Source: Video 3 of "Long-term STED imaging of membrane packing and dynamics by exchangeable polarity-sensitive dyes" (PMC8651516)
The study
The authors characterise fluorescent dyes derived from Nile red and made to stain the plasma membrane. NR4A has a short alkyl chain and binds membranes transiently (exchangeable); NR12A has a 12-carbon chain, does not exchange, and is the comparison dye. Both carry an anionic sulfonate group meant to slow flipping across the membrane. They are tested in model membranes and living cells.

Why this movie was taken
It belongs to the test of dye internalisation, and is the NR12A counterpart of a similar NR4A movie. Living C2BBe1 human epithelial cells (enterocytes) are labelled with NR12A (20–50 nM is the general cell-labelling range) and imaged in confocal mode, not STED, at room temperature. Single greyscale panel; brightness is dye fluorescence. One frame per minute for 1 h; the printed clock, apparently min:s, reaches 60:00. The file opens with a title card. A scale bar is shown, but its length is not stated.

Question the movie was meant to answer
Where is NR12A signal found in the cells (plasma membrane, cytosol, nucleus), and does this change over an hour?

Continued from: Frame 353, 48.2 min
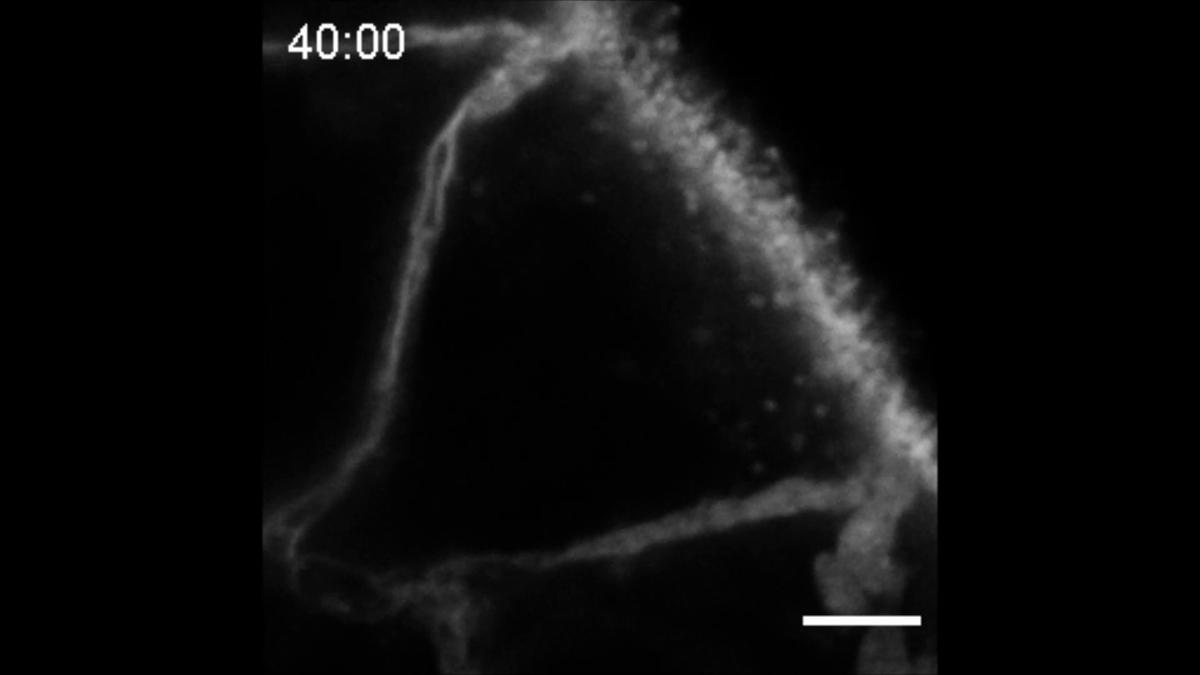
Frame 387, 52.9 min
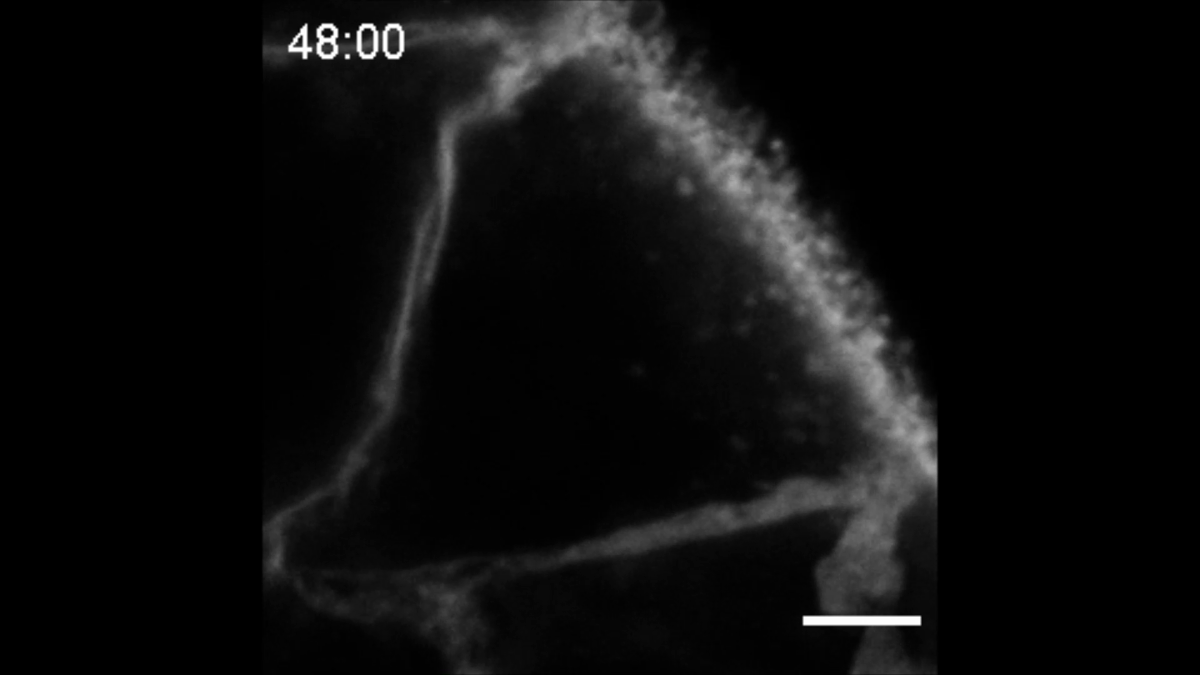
The enterocyte keeps feeding NR12A into a small pool of endosomes, about eighteen distinct puncta per section, only slightly more than around 40 min. One body under 1 μm inside the upper microvilli can be followed from about 41 to 48 min. It is elongated and about 1 μm long at 44–45 min, then rounder, which fits a slow or tethered endosome changing shape or turning; so near the fringe, a deep membrane fold is also possible. The group near the lower corner reshuffles into irregular, partly ring-like patches by 42–45 min and separate puncta at 46 min, then looks fainter at 48 min, perhaps by dispersal or a focus shift. The deep interior stays nearly black, so vesicles still explain the uptake better than flipping.

The upper lateral contact closes its long eyelet by about 43 min, and by 48 min it looks double farther down over about 3 μm. Its far end, by the opposite corner, gapes into a wedge at 42–45 min and closes by 48. Neighbouring membranes are probably opening and resealing locally, or shifting folds through the section. The opposite corner's loop flattens into a doubled border. Bright spots beyond the microvilli appear at different places at 41, 42 and 48 min, fitting swaying tips or loosely held vesicles.

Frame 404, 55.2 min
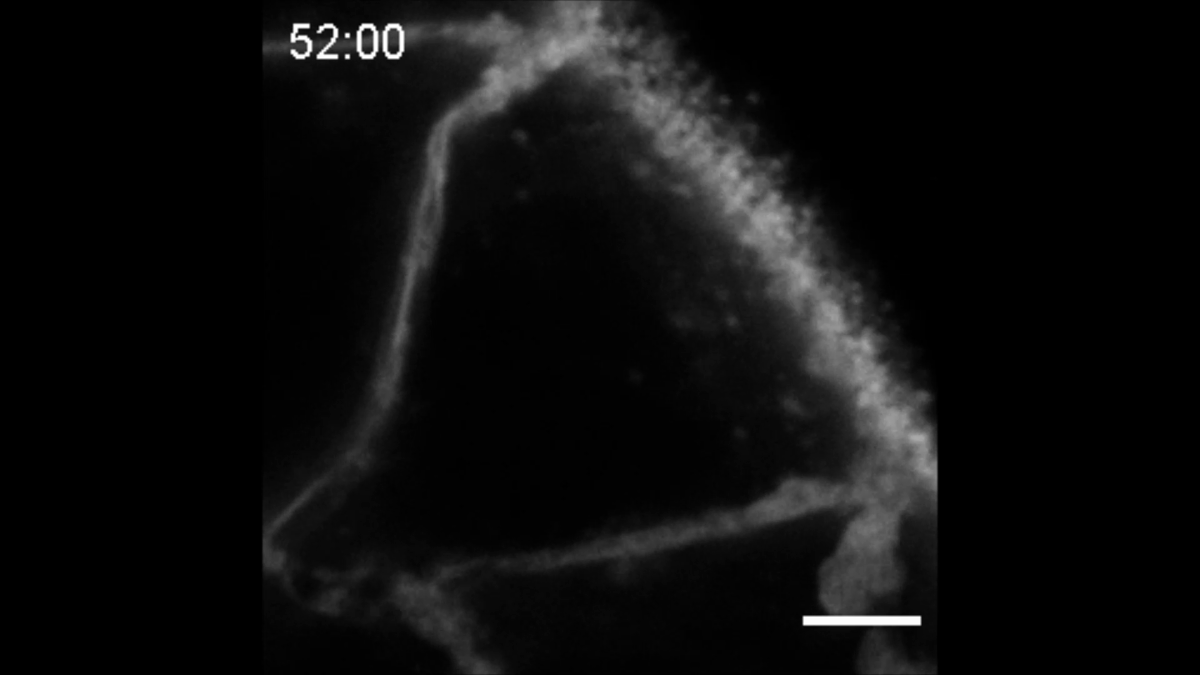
The enterocyte holds its NR12A-labelled endosomes in a slow turnover rather than filling up. The body tracked beneath the upper microvilli stays until 50 min, fades at 51 and is not clear at 52, so it probably moved, reshaped or left focus. Another near the lower corner persists from 49 to 52 min, turning from round to irregular. A faint punctum about 6 μm inside the microvilli hardly moves from 48 to 52 min, suggesting that some carriers reach the interior and are held there. Two more stand out beside the upper lateral contact at 52 min. Between them the interior stays nearly black, still with no sign of appreciable flipping.

Slender projections change minute by minute along the free surface, and by 52 min its upper part looks more splayed, with spots beyond it whose attachment is unresolved. The upper lateral contact narrows its gap and smooths its bends, while the opposite corner reopens a loop at 50 min that then breaks into smaller compartments. Membrane folding and adhesion there remain reversible.

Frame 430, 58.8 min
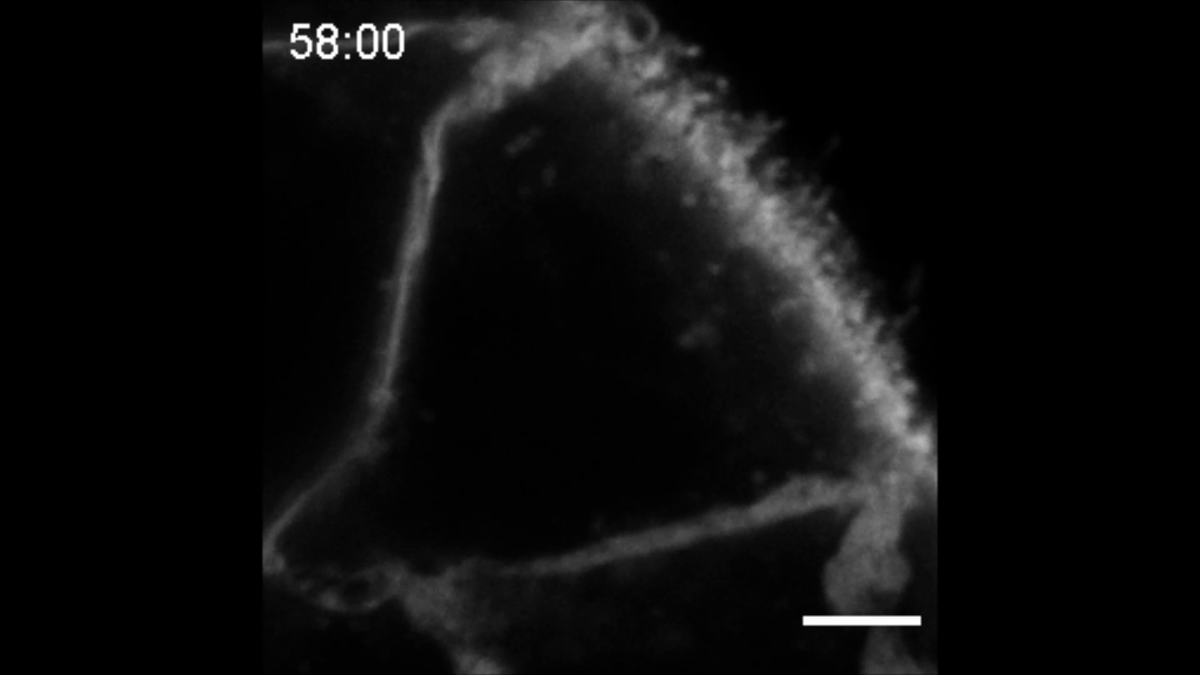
The enterocyte keeps reshuffling its NR12A-labelled endosomes, with no net gain. A group about 3–4 μm beneath the middle of the free surface stays near its place from 52 to 58 min, turning from separate puncta into an irregular patch, which fits endosomes clustering or fusing. Beside the upper lateral contact, carriers become elongated by 56–58 min, one about 1.5 μm long; they may be tubular endosomes, adjoining vesicles or vesicles moving during the scan. The group near the lower corner thins, and the deep punctum is lost after 54 min, so it was held only for a while. The rest of the interior is still nearly black.

The microvilli look more finger-like, and by 58 min thin streaks lie just beyond them, perhaps long protrusions passing through the section. At the upper end of the free surface, a faint rim sharpens into a ring about 1.5 μm wide against the fringe from 55 min, clearest at 58 min. It is probably a bleb, a tethered vesicle or a curled fold. The opposite corner re-forms small loops.

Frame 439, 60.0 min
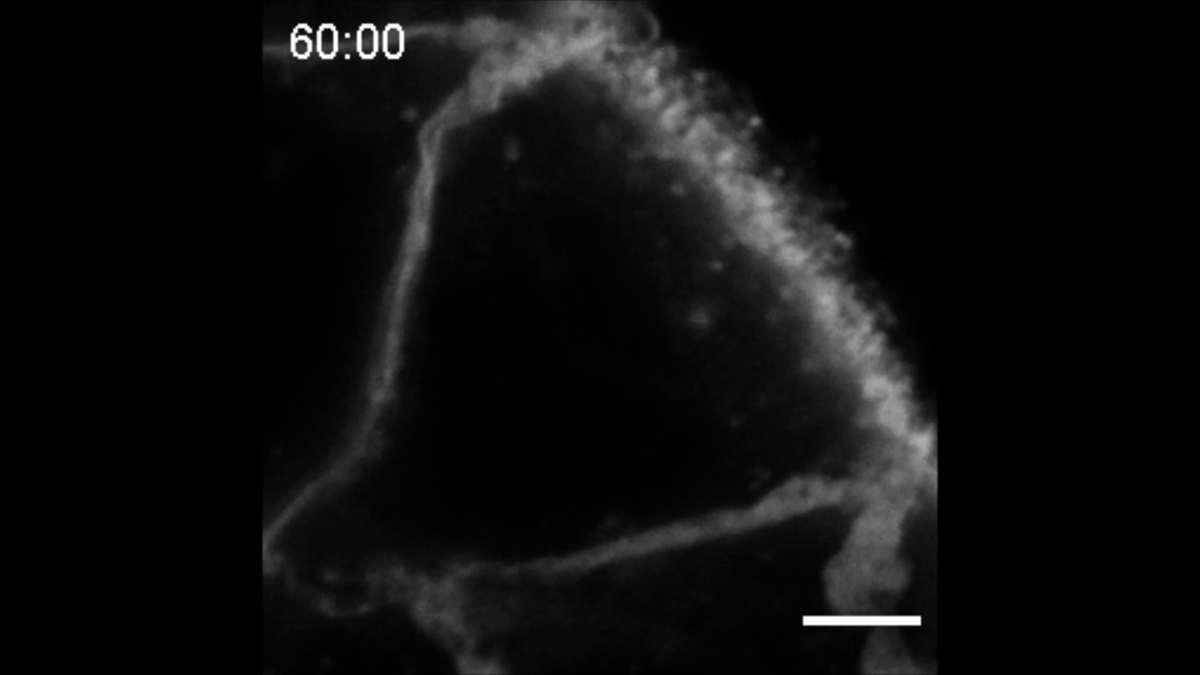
After an hour, the enterocyte still keeps NR12A mainly in its plasma membrane, with a small endosomal pool of some fifteen to twenty distinct puncta per section, about as many as in the first ten minutes, and no appreciable signal across the cytosol or nuclear region. That favours slow endocytosis, perhaps balanced by recycling, over substantial flipping; a trace of flipped dye could be too dim to see in this single section.

The endosome group beneath the middle of the free surface compacts from an irregular patch into a rounder body, shifting just under 1 μm by 60 min, while two smaller puncta nearer the microvilli barely move. On the neighbour's side of the upper lateral contact, a small bump at 59 min is followed at 60 min by a separate bright punctum close by. It could be a vesicle leaving the lateral membrane or a fold passing through the section.

Slender protrusions over 1 μm long, one hooked, stand out at 59 min and are gone at 60, when bead-like tips dominate. They probably bent out of the section, as shedding was not seen. The ring at the upper end is still in place, its outer side the brighter, and the opposite corner's loops break up, so surface folding continues.

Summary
The enterocytes exchange membrane between their surface and a small endosomal pool while remodelling their borders. NR12A, inserted from outside, follows that membrane. By the printed clock, dye at 0 min lies almost wholly in the plasma membrane, brightest along the free surface, where dense microvilli probably stack many folds. A few faint puncta already lie beneath that surface, and by 4 min about fifteen can be counted, most likely endosomes carrying labelled membrane inward.

About half of the puncta have a counterpart in nearly the same place a minute later; some compartments last much longer (17–22 and about 41–50 min). Their number per section changes little: about 16 at 5–11 min, a dip to 10, then 18–20 at 41–52 min and about 17 at the end. Recycling, or movement out of the section, may offset new uptake.

The surface label also shifts. The free surface gains about 30% by 24 min and levels off, whereas the upper and lower lateral contacts reach about 1.5 and 2 times their starting brightness, and a folded border beside the lower free corner about 4 times. The fringe broadens from the first minutes. The upper lateral contact splits from 14 min, encloses eyelets, and mostly recloses by the end.

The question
NR12A stays mainly in the plasma membrane for the hour, spreading from the free surface toward the cell–cell borders. A minor share appears in cytoplasmic puncta, about as many at 4 min as at 60 min, mostly within about 4 μm of the free surface. Enterocytes of pig jejunum likewise hold dye-labelled early endosomes just beneath the brush border for up to an hour (PMC3790744). No appreciable diffuse cytosolic, reticular or nuclear signal develops: the deep interior stays near 1% of the fringe's brightness, and its slight rise in the first half hour could be out-of-focus light. This favours limited endocytosis over substantial flipping, although neither was tested directly. In U2OS cells, internalisation of NR12A and related probes was almost absent for 20 min and rose only slightly by 1 h (PMC9470265).

The movie answers the plasma-membrane question clearly, but the cytosol and nucleus only partly. The nucleus is never outlined, one optical section follows essentially one cell, and focus changes prevent a reliable uptake rate. In the companion NR4A movie, internal puncta gain about tenfold in summed contrast over the same hour around a dark nucleus, while here that measure is no higher at the end than at the start. That is one differently shaped cell per dye, so it does not yet rank them.

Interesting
1. The free-surface fringe doubles in depth, from about 2.5 to 5 μm (1.4 to 2.6 μm at half height), and becomes tufted and beaded. Microvilli may be splaying, lengthening or shedding vesicles; contraction of the terminal web is proposed to fan microvilli (PMC7616328). I am fairly sure of the change, unsure of the cause. Z-stacks with labelled actin or villin, at 37 °C, and with dye and light-dose controls would separate physiology from focus or phototoxicity.

2. The upper lateral contact splits and rejoins between 14 and 60 min. Neighbours may be opening lateral spaces between adhesions, or folds may be crossing the section. Confidence is moderate; labelled E-cadherin and desmoplakin with a fluid-phase extracellular tracer in z-stacks could decide.

3. The lateral contacts and the folded border brighten more than the free surface. Dye may still be reaching sheltered membrane through narrow gaps or along the outer leaflet, although tight junctions act as a fence to lipid diffusion (PMC9289151). Confidence in the brightening is high, in the cause low, since folding or focus could suffice. Photobleaching recovery in filter-grown monolayers dyed from one side would test this.

